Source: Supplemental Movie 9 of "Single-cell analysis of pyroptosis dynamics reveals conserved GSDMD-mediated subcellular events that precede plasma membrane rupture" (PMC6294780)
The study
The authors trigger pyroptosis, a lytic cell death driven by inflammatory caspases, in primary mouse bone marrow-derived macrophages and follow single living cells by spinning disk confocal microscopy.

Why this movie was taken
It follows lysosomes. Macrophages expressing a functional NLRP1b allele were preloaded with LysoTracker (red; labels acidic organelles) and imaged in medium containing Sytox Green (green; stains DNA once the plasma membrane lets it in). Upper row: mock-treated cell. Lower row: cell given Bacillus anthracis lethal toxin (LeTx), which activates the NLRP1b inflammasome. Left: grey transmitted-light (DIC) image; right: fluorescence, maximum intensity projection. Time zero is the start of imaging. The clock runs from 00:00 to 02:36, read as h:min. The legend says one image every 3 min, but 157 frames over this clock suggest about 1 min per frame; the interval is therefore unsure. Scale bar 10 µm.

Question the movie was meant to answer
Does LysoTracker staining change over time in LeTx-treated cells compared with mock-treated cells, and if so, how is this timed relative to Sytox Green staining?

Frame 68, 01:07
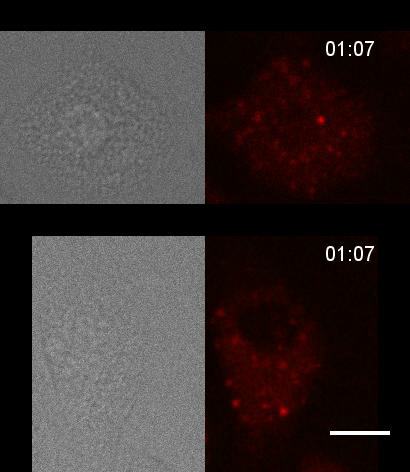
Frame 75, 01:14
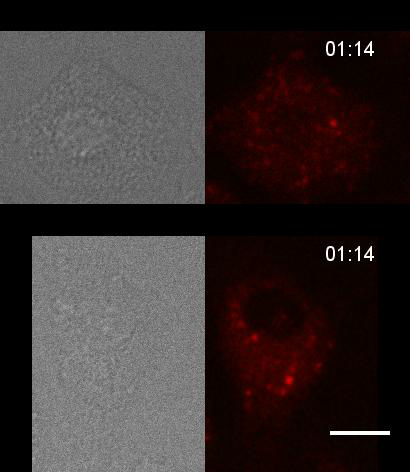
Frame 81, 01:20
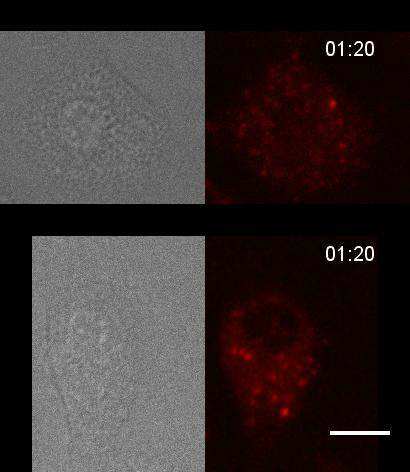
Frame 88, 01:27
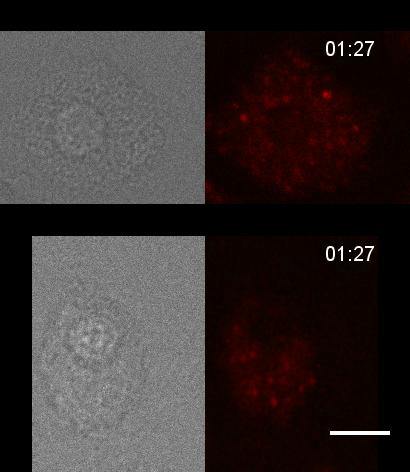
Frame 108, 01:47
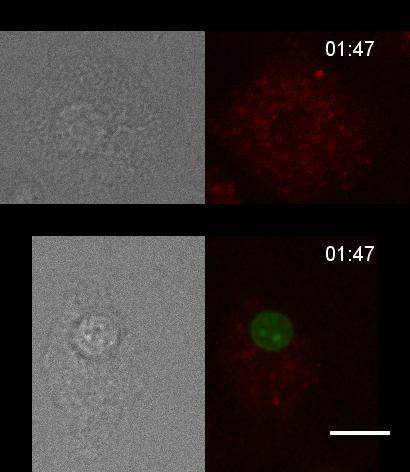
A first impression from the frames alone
Acidic vesicles lose LysoTracker minutes before detectable Sytox Green entry. Seen: LysoTracker is strong at 01:24, about half by 01:27, and the nucleus is first faintly Sytox-positive at 01:29-01:30. The mock-treated cell keeps its puncta. Known: LysoTracker needs a proton gradient and an intact vesicle membrane. Gasdermin pores can pass ions before larger dyes do. Inference: lysosomal failure belongs to a pre-lytic window, perhaps driven by ion flux or ATP loss. Sytox detection also lags because the dye must enter and accumulate on DNA, so the true gap to first pore opening could be zero or negative. This is the tested question, so it is important but not unexpected.

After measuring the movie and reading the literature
Acid-vesicle dye fades minutes before DNA dye enters
In one dying macrophage the dye marking acidic vesicles drops by nearly half within about three minutes, 3-4 minutes before a DNA dye is detectable, but the steep drop falls in the same minute as the cell visibly breaks down, so this movie cannot show that lysosomes fail before the outer membrane opens.

The test that would settle the cause, LysoTracker together with a small entry dye in one cell, is not in these movies. What follows separates what is seen from what is inferred.

A macrophage given lethal toxin keeps its acidic-organelle stain for about 85 minutes, then loses almost half of it in three. Red is 0.99 of its prior level at frame 85, 0.93 at 86, 0.67 at 87 and 0.52 at 89; nuclear Sytox first exceeds three standard deviations at frame 90. The mock cell does not change over this window. The order is real, with a lag of 3-4 frames. The same cell appears in Fig. 4a, whose labels fit one minute per frame by eye. The order repeats in the one other LysoTracker movie, so 2 of 2 cells show it. It is also the headline of Fig. 4, its text and Suppl. Fig. 5, with 46 cells. The finding is in print.

The meaning is less settled. About 87% of the red is diffuse or unresolved, and it falls together with the puncta, many of which remain dimly in place. In this one cell the transmitted-light texture jumps in the frame where red falls, after a slow rise over several frames. In Movie 17, also one LeTx cell, ethidium enters the nucleus at such a jump while Sytox becomes strong 3-5 min later. In Movie 15 Fluo4 falls at the break, just before PI. I infer that the stain may fall as the membrane opens, rather than in a window before it.

Several measurements go against that. LysoTracker is membrane permeant, so it need not wait for a pore. In Movie 7 TMRM halves one frame before the clear break. Fluo4 rises before the break in Movie 15. The nuclear template settles later than the texture jump, and in Movie 10 it is inconclusive. The bright acidic vacuole in Movie 10 itself dims, and some LeTx cells in Suppl. Fig. 5 decline from about -24 to -12 min. I therefore put the leak-or-opening reading at less than even odds and limit it to this cell.

Two published observations bear on it: cytosolic dye lost just before PI with organelle dye kept (PMC10611922), and LysoTracker-stained lysosomes persisting past LeTx death (PMC2775945). The paper's mean calcium rise precedes PI by 12-15 min, as the first reader's caution anticipated. Ion flux or ATP loss as the cause stays untested. The result is ordinary; what remains is a caution about reading Sytox as the time of membrane opening.

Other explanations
1. Lysosomes lose acidity before plasma membrane opening (the paper's reading; about 0.35 for this cell). For: puncta dim; the acidic vacuole in Movie 10 drops within one 3 min frame (99.9th percentile 190 to 49); acridine orange shows acidity loss after LeTx; early-declining cells in Suppl. Fig. 5; TMRM loss before the DIC break in Movie 7. Against: in this cell nothing falls clearly before frame 87 (frame 86 = 0.93).
2. Ion flux or ATP loss upstream (the first reader's suggestion; about 0.5 as a contributor to either reading, untested). For: mean Fluo4 rises about 12-15 min before PI in the paper. Against: never measured in LysoTracker cells; ATP not measured.
3. Flattening or focus change as main cause (about 0.15). For: shape changes in the same minute, z-step 2 um. Against: the fall persists and deepens to 0.29; Sytox-stained chromatin is sharp.
4. Bleaching or display scaling (below 0.03): the mock cell is flat over the window.

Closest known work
PMC6294780 (source, opened): nearest; the same finding plotted for 46 cells.
PMC2775945 (opened, passages): LeTx causes Nlrp1b-dependent acidity loss by acridine orange; LysoTracker Red-stained lysosomes stayed visible up to death and up to 30 min after trypan-blue permeability. Same toxin; different cell line, no per-minute traces. Agrees with residual puncta, not with strong loss.
PMC10611922 (opened, passages): LPS + ATP pyroptosis, 1 min imaging; cytosolic dye lost just before PI influx, organelle dye (MitoTracker) retained. Differs in stimulus and dye; not LysoTracker.
PMC12631165: not opened beyond the search abstract (gasdermins on organelles including lysosomes).
Left as new: only the one-cell coincidence of the steep fall with the DIC break, and the caution drawn from it.

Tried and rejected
Bleaching, repeated frames and illumination glitches. A 3 min interval (Fig. 4a match by eye). Earlier selective punctum loss: frame 86 brightest-spot value 0.68 lies within earlier scatter, 0.61-1.24. Raw punctum signal plateauing at 0.65 contained a noise floor (0.68 of 2.35 per pixel); corrected, about 0.5. Whole-frame DIC correlation was dominated by fixed pattern. Nuclear template correlation did not sharply mark the break in Movies 9, 10 or 17. Pixel matching to figure files was not possible.

